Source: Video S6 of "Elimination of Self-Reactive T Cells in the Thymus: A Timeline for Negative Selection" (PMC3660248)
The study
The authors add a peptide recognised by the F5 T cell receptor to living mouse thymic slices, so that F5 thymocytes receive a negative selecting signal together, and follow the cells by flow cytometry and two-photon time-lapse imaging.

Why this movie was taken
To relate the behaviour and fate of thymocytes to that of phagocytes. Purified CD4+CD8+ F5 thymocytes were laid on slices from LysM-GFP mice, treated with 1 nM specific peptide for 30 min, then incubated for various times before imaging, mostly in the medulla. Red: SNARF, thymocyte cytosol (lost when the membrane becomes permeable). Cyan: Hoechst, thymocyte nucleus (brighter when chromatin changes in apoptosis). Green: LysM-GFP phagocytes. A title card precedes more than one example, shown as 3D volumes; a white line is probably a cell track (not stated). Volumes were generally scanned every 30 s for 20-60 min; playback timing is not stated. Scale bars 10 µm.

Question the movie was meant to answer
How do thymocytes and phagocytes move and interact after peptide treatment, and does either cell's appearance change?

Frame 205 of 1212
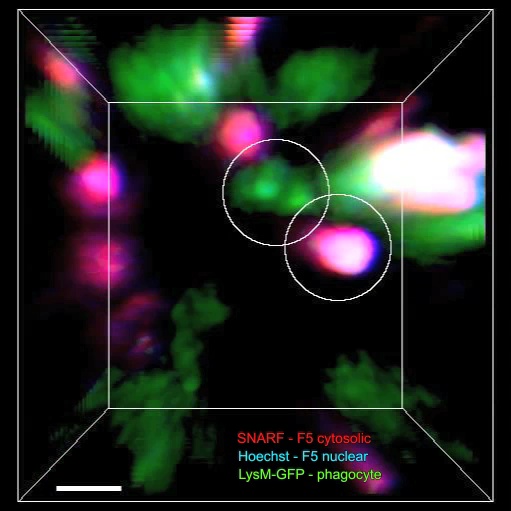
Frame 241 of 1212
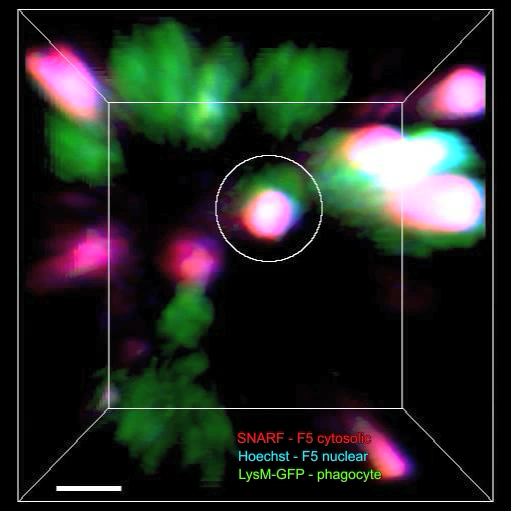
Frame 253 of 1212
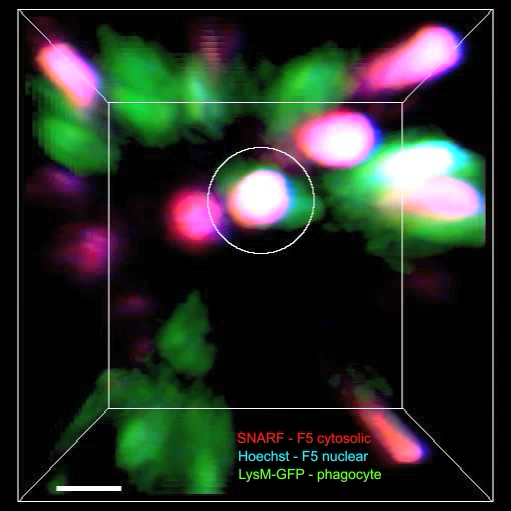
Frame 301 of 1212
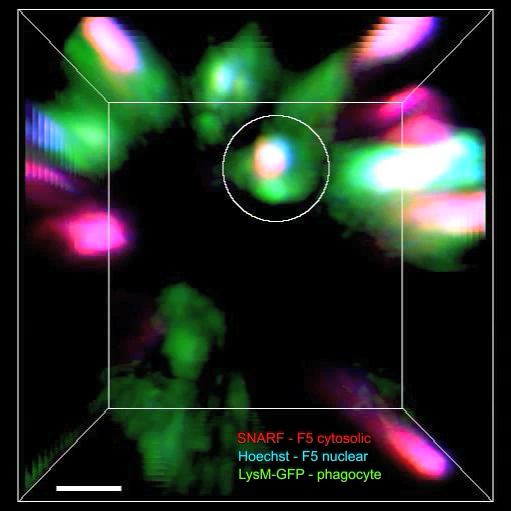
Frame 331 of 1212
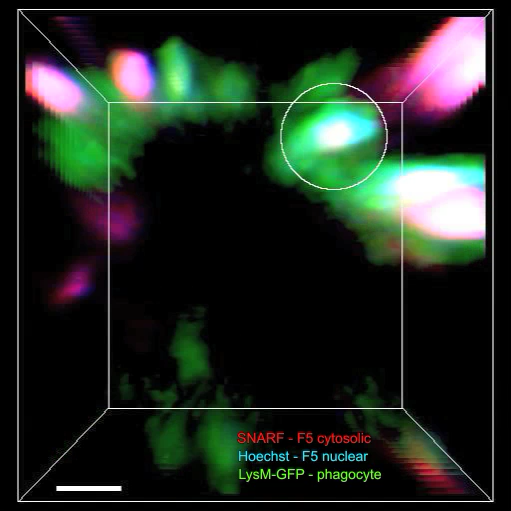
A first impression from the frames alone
A membrane-intact thymocyte is enclosed first and loses its cytosolic signature afterwards. Seen: the thymocyte is still SNARF-bright when LysM-GFP lies beside it (241-275) and when LysM-GFP surrounds much of it (301). At 309 and 331 the signal inside that envelope is Hoechst-dominated. A phagocyte collecting an already leaky corpse would show the reverse order. Established: macrophages can recognise phosphatidylserine before the membrane fails, and later thymic-slice work cited in the summary supports phagocyte help in deletion. Inference: the phagocyte either finishes off a committed cell or takes up a viable one. SNARF is pH-sensitive, so phagosome acidification could mimic permeabilisation.

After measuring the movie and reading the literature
Thymocyte reaches phagocyte before losing its dye
In the circled cell, an immature T cell touches a scavenger cell about six minutes before its cytoplasmic dye fades, while full wrapping comes before the fading by only minutes or less; the source paper already reports and plots this order.

The movie cannot show when the cup closes in depth or whether the phagocyte causes death. What it shows is order, most securely contact before dye loss.

In Example 1 the circled thymocyte docks at about frames 229-235 with its displayed blue/red ratio at baseline. The ratio holds at 0.93-1.09 until 295, then climbs to 1.16, 1.42, 1.48 and 1.89 over frames 301-319, while other bright cells stay at 0.84-1.01. At 30 s per volume contact leads by about six minutes, and arrival as a leaky corpse is excluded for this cell. Enclosure first is weaker. My initial measure put near-complete wrapping within a minute of dye loss, but it rises artificially when red falls; without that condition wrapping leads by anything from 0 to about 3.5 min. Red is already slipping at 289-301.

Checking every example gave six distinct events, because S5 Example 4 and S6 Example 2 are the same cell. Five of six are SNARF-bright in contact and later lose SNARF. Only two of six are visibly enclosed first, and two cannot be judged. Two go against it: one whitens while partly outside, and one turns purple and splits outside the phagocyte, with the part taken up still holding dye at the end. So "enclosed first" is one pattern among these chosen examples, not a rule.

None of this is new. The abstract says thymocytes were often engulfed before chromatin and permeability changes. The Results report 31 of 31 deaths in intimate contact or enclosed, 2-56 min after contact. The lower row of Fig. 6E is this same cell with its ratio curve, Fig. 6C shows three of the S5 cells, and the Discussion already proposes phagocytes as executioners. Kurd et al. (2019) tested cause: masking phosphatidylserine or losing Tim-4 leaves more autoreactive thymocytes alive.

The likely reading is a committed cell, its cytosol still sealed, that completes death during or after uptake. Commitment is inferred from populations: caspase 3 and annexin V rise from about two hours, and no deaths were seen with the caspase inhibitor in 601 h. Neither is visible in the circled cell, and because the inhibitor also limits phosphatidylserine exposure it cannot separate killing from clearance. The first reader's warning about SNARF and acidity stands: no pH control appears in the passages read, and clipped blue prevents a Hoechst check here, though the authors report both dyes changing together. What remains unplotted is the closure-to-loss interval, which one projected cell cannot establish.

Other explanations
1. Dye loss and closure are simultaneous, or permeabilisation is autonomous and closure coincidental (0.2). For: lead of 0-3.5 min depending on the measure; S5 Examples 1 and 3. Against: 31 of 31 deaths in intimate contact or enclosed, against 7% of viable thymocytes.
2. SNARF shift from phagosome acidification or overlay of green, not permeabilisation (0.07). For: SNARF is pH-sensitive (established knowledge); no pH control in the Methods passages read. Against: authors report SNARF falling and Hoechst rising together, and Fig. 6A shows it in a panel without a GFP channel. Not testable here, blue is clipped.
3. Viable, uncommitted cell eaten and killed (0.03). Against: caspase dependence. But zVAD also blocks phosphatidylserine exposure, so it cannot separate killing from clearance.
4. Phagocyte only above or below the thymocyte in Example 1: unlikely, since the green stays with it through the rest of the example, but sections were not possible. Collection of an already leaky corpse: excluded for this cell, ratio at baseline on arrival.

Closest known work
PMC3660248 (source, opened): same cell, same order, same inference.
PMC6957271, Kurd et al., eLife 2019 (opened, passages): same dyes and LysM-GFP slices, death concurrent with phagocytosis; adds phagocyte depletion, annexin V masking and Tim-4 loss, concluding that phagocytosis promotes death. Differs in TCR (OT-I) and in testing cause.
PMC7609743, 2020 (opened, passages): Fas-driven death in slices; masking phosphatidylserine rescues cell loss while membrane-compromised cells build up. Different stimulus.
PMC4867531 (abstract only): a C. elegans death needing caspases and engulfment.
Left as new: nothing established; only the unplotted closure-to-loss interval and its exceptions.

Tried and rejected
Bleaching or display change: neighbours flat. Splice: regular steps. My first coverage measure as proof of enclosure within a minute: withdrawn, it depends on red. Counting S5 Example 4 and S6 Example 2 as separate repeats: rejected, same cell. Hoechst timing and orthogonal sections: not possible. First tracking script crashed, rerun as a check.

